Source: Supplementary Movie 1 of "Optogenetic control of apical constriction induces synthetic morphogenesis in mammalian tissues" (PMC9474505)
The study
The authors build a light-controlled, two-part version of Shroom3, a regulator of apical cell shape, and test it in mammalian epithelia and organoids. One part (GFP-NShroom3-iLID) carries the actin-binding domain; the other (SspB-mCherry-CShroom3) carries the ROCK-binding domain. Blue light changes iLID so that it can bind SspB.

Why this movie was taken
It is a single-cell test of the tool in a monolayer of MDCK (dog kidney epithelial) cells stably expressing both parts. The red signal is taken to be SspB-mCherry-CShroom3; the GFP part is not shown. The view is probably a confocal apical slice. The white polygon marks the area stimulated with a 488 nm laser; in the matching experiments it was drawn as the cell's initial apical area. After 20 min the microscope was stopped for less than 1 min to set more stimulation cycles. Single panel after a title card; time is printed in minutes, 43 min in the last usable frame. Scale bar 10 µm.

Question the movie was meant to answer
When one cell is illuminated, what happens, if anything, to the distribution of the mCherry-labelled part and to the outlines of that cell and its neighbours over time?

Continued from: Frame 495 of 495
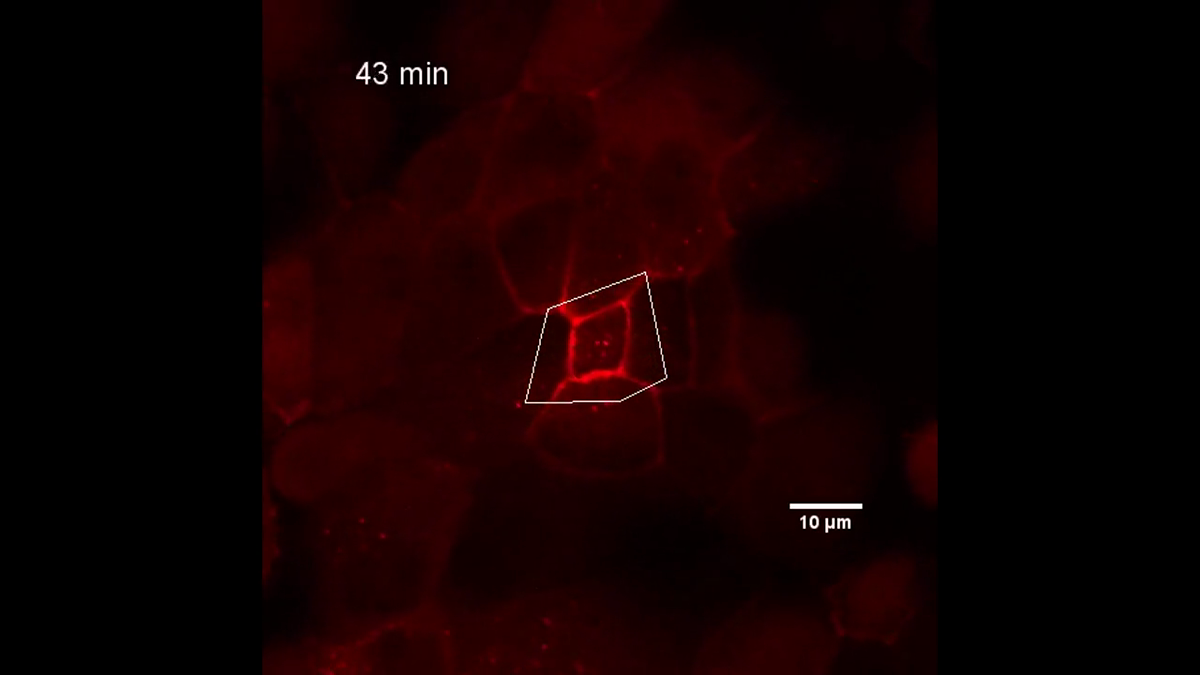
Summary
MDCK apices are held in balance by their own junctional belts and their neighbours' pull. OptoShroom3 should shift that balance: lit iLID on actin-bound NShroom3 captures SspB-mCherry-CShroom3, whose ROCK-binding half probably activates myosin II.

From 0 to 3 min the target cell kept its shape, with cytoplasmic haze and a weak junctional rim. At 4 min, the first image showing the polygon, its junctions brightened two- to threefold with corners unmoved. Its interior haze did not measurably fall, so the supply probably came largely from outside the slice. By 19 min its apex had lost nearly 40% of its area, starting within the first few minutes. Around the 20 min pause the belt faded, then recovered by 21 min, while the apex stayed narrow. Constriction stalled until about 25 min, resumed to 39 min, then plateaued to 43 min at slightly under half the starting area, about 150 to 65 µm².

Neighbours stayed attached; some stretched, while others were carried inward or narrowed. Focus or tissue height also changed, so areas are approximate. The sequence plays three times but is one experiment.

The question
The illuminated cell concentrates SspB-mCherry-CShroom3 at its junctions within about a minute (frame 258 to 259; replayed 422 to 423). Its apical outline then shrinks over tens of minutes (259 to 332; replayed to 495), and attached neighbours shift or deform toward it. Recruitment largely reverses at the 20 min pause and returns by 21 min (frames 287–290).

The movie answers clearly for junctional recruitment and order of events, and shows apical shrinkage well in this one cell. It answers only partly for the source of the recruited protein, because a single slice shows no matching loss in the target's cytoplasm, and for cause: ROCK, myosin and GFP-NShroom3-iLID are not shown, no unstimulated or single-component control is included, and recovery of shape after prolonged darkness is untested.

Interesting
1. Contacts beyond the polygon, especially from the target's left corners, brighten and follow the pause. The upper neighbour also loses haze at its far end in the light, regains part of it in the dark and loses it again, so its own protein is probably recruited by scattered light or diffusing lit iLID, and it might contract too. Fairly sure of the spread, less sure of the cause. Test: mosaic cultures with non-expressing neighbours, or smaller illuminated areas.

2. Constriction stalls for about 4 min after the pause, changes direction and finally stops despite a persistent belt: the lower left corner leads early, the lower right later. Neighbour resistance may set rate and direction, although myosin or ROCK could be limiting. Moderately sure of the pattern, given a focus or height change that overlaps the stall. Test: image myosin, and laser-cut neighbouring junctions late in stimulation.

3. Recruited protein lines the perimeter, with only a small central cluster that mostly dims and returns around the pause. The edges with the strongest belt, lower and left, shorten most. Purse-string contraction may dominate, and the cluster may be medial actin or light-sensitive aggregates. Low confidence from one plane. Test: z-stacks with F-actin, active myosin and NShroom3 imaged together.

